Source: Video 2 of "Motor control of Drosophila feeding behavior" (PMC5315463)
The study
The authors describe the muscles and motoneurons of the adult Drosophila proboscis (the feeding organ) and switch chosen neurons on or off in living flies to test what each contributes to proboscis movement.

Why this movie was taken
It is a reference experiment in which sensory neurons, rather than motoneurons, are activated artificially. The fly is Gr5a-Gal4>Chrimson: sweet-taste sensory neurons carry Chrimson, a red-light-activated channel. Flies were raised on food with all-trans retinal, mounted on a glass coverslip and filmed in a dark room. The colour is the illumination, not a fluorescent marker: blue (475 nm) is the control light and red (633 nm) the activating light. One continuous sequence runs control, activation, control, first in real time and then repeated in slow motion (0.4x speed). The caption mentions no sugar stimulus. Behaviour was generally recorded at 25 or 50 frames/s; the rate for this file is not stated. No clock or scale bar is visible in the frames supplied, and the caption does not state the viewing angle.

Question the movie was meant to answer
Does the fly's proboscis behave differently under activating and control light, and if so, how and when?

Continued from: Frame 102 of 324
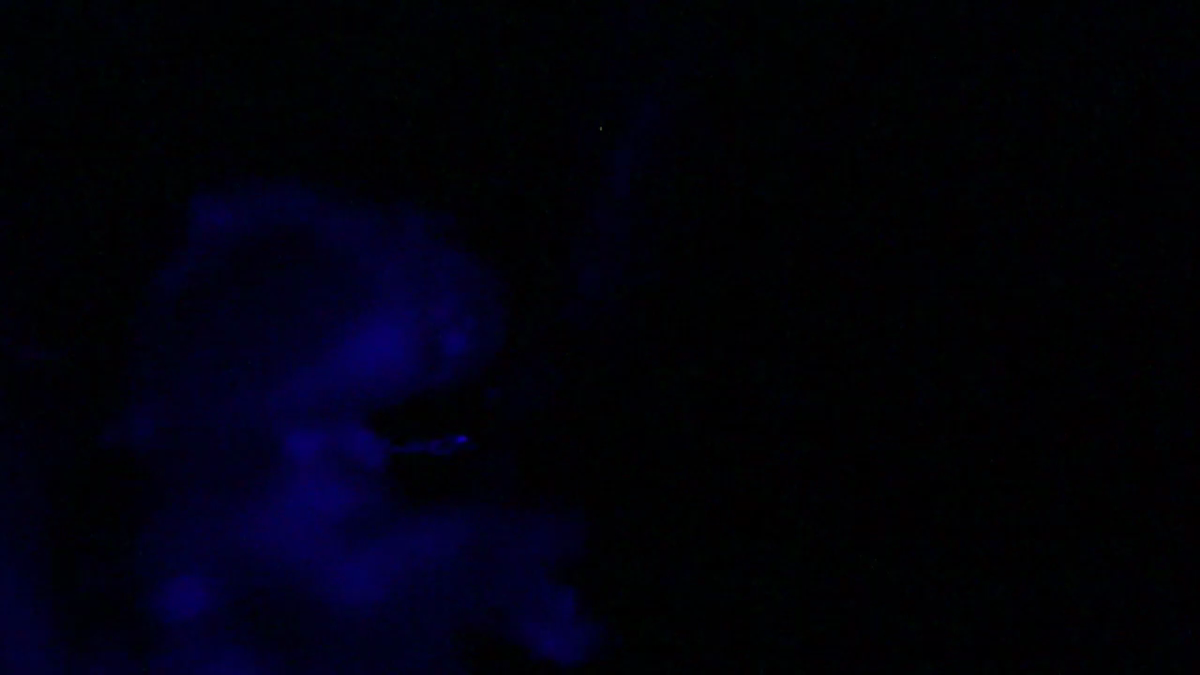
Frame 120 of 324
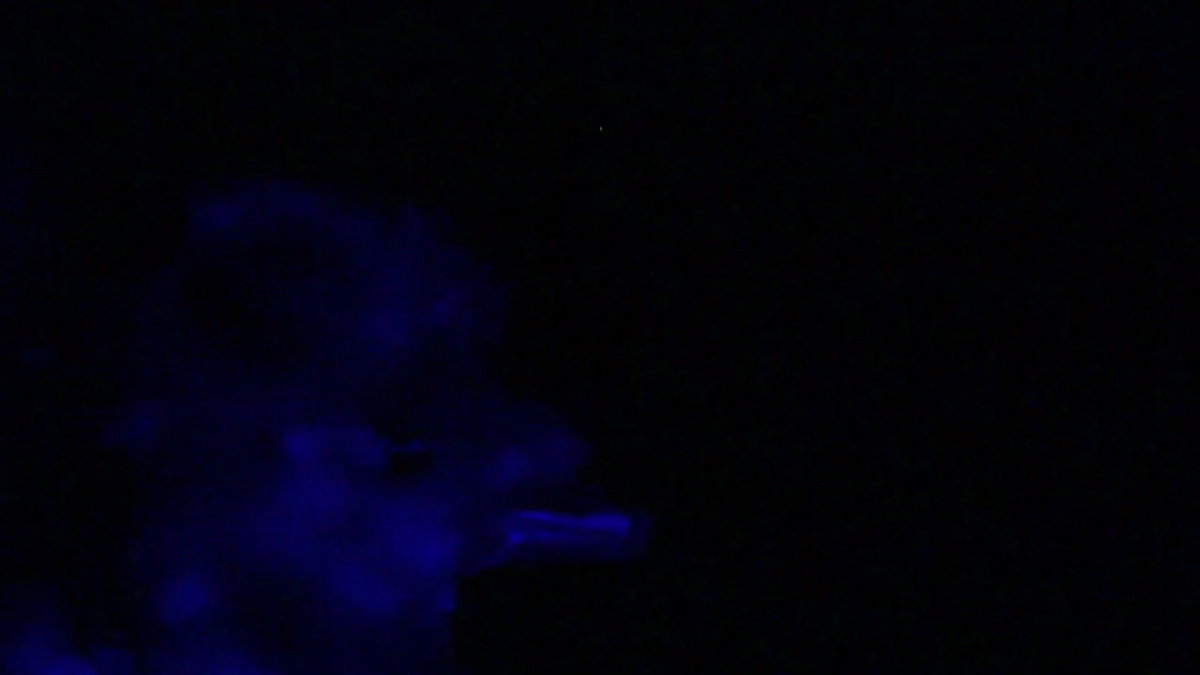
The fly keeps driving its forelegs under control light, and the proboscis stays folded. A limb first swings upright in front of the face and then leaves, while the bulge beside the eye and its surface spot stay put. The fly then changes leg posture within a few frames. One femur lifts from a downward slant to roughly level, and a rounded mass appears between it and the head and stays there.

That mass is probably the knee of the other foreleg, with its tibia folded back across the face. A blurred limb shows behind the head as the mass appears, and the face dims as if covered. Head grooming could produce this, but so could searching, and no rubbing is evident.

The outer edge of the folded bulge remains faintly visible above the mass and hardly moves, whereas each earlier extension carried the tip far beyond it. A third full extension is therefore excluded through this posture change; only small movements of the labella could be hidden behind the leg and the dimness.

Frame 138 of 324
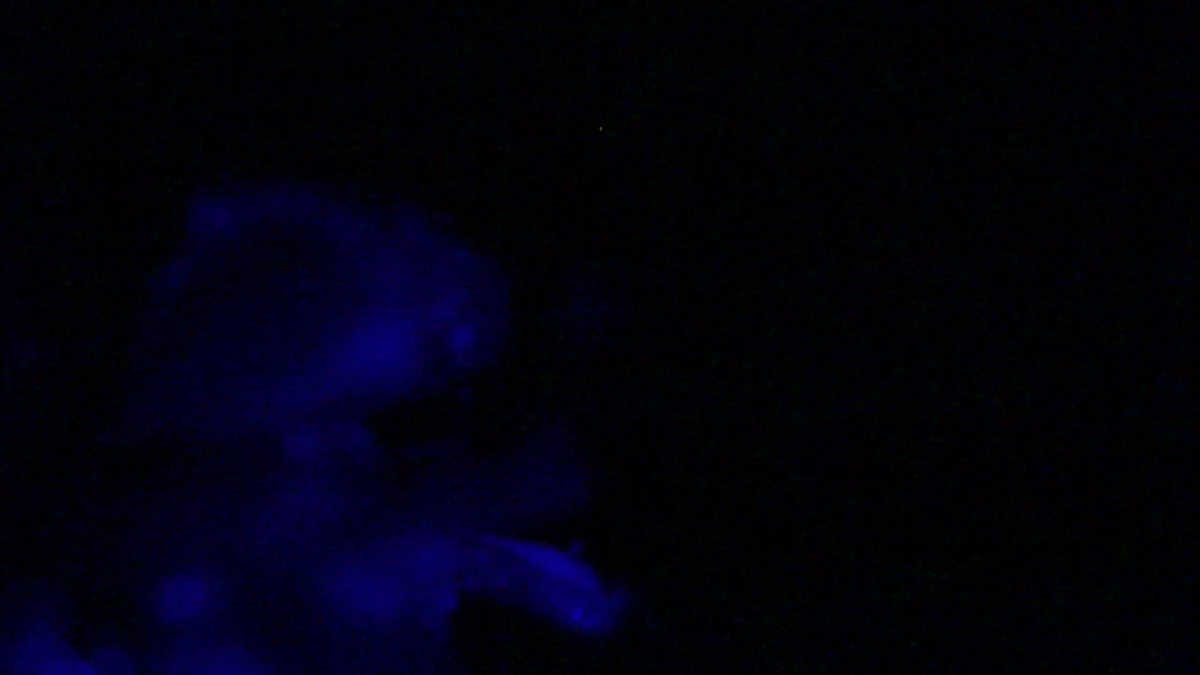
The forelegs uncover the face as the first showing ends, and the proboscis reappears still folded under control light. The rounded mass below the head drops toward the nearer femur over a few frames and a dark gap opens between head and legs, while the bulge beside the eye keeps its outer edge and its surface spot brightens. This favours a leg as the earlier cover over partial proboscis extension. No rubbing of the face is evident, so searching or struggling still fits as well as grooming. The sweet-driven output shows no sign of persisting for the 43 frames recorded after the activating light went off.

The sequence stops there and the screen goes blank at frame 127. Frame 138 begins the slow-motion repeat and shows the fly as it was at frame 30, before the activating light. The femora and folded proboscis in it belong to the first control period, and it says nothing about the fly's later recovery.

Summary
Gr5a taste neurons normally report sugar to the brain's feeding circuits, which recruit motoneurons moving the rostrum, haustellum and labella. Here Chrimson replaces sugar. Under control light (frames 1–50) the fly sweeps its forelegs while the proboscis stays a folded bulge. Activating light is added at frame 51, with the control light still on, and protraction is visible by frame 53. The rostrum swings out, the overlapping haustellar unfolding nearly straightens the organ by frame 57, and the labella broaden and briefly lift by frame 59. The rostrum starts back at frame 60, withdrawal turns around partway near frame 65, and a second extension is out by frame 68. The fly briefly holds this through frame 72, then withdraws, folding almost completely by frames 80–83, still under activating light. Control light alone returns at frame 84. The proboscis stays folded through frame 126, while the forelegs keep moving. Frames 127–137 are blank, and frame 138 starts the slow-motion repeat from real-time frame 30, so nothing after frame 126 is independent evidence. Frame rate is unstated, so times remain in frames.

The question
Yes: in this fly the proboscis behaves differently. It extends twice during activating light (frames 53–62 and 66–75) and shows no extension under control light alone before (1–50) or after (84–126). The movie answers this clearly for large movements, since the bulge's outer edge can be followed even while a leg covers part of the face around frames 110–124. It answers only partly for small labellar movements, because control light is dim. Control light stays on throughout, so the added red light is what changes. That does not by itself prove that Gr5a activation is the cause: one fly is shown, without a no-retinal or no-Chrimson control, so a visual response to the added light remains possible. In the same paper's GMR18B07>Chrimson movie, activating light of about 100 frames gives one sustained partial protrusion instead of repeated full strokes, which suggests that light alone does not dictate this pattern, although it is not a matched control. Continuing leg movement argues against general arousal. The muscles and neurons named are inferred from other work.

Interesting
1. Constant light produces repeated strokes, and the last fold precedes light-off (frames 53–83). A motoneuron-driven fly in the same paper keeps its proboscis out under activating light, so the alternation probably arises between taste neurons and motoneurons. A central rhythm or proprioceptive feedback could alternate extension and withdrawal; adaptation could end the series. The repetition is certain, the mechanism is not. Longer illumination, Gr5a calcium imaging and silencing proboscis proprioceptors would separate these.

2. The labella start the first stroke as a narrow knob and broaden at its end (frames 57–59), but are already that broad when the second stroke unfolds (frames 68–69). They lift faceward only briefly in the first stroke and tilt toward the legs in the second. Labellar muscles may stay partly active through the incomplete withdrawal. I am fairly sure of the outlines, less sure that breadth means spreading. Frontal filming at graded light intensities, with labellar motoneuron recordings, would test this.

3. The rostrum leads both withdrawals: the palps move back while the outer edge of the tip has scarcely shifted (frames 60 and 73). Withdrawal may be a separate motor programme rather than extension reversed, and rostrum retractors are distinct muscles in other work (PMC7316511). I am fairly sure of the lead, less so of its cause, and the labella change posture with the first reversal rather than clearly after it. High-speed joint tracking across flies, with retractor motoneurons silenced, would distinguish active pull from passive recoil.

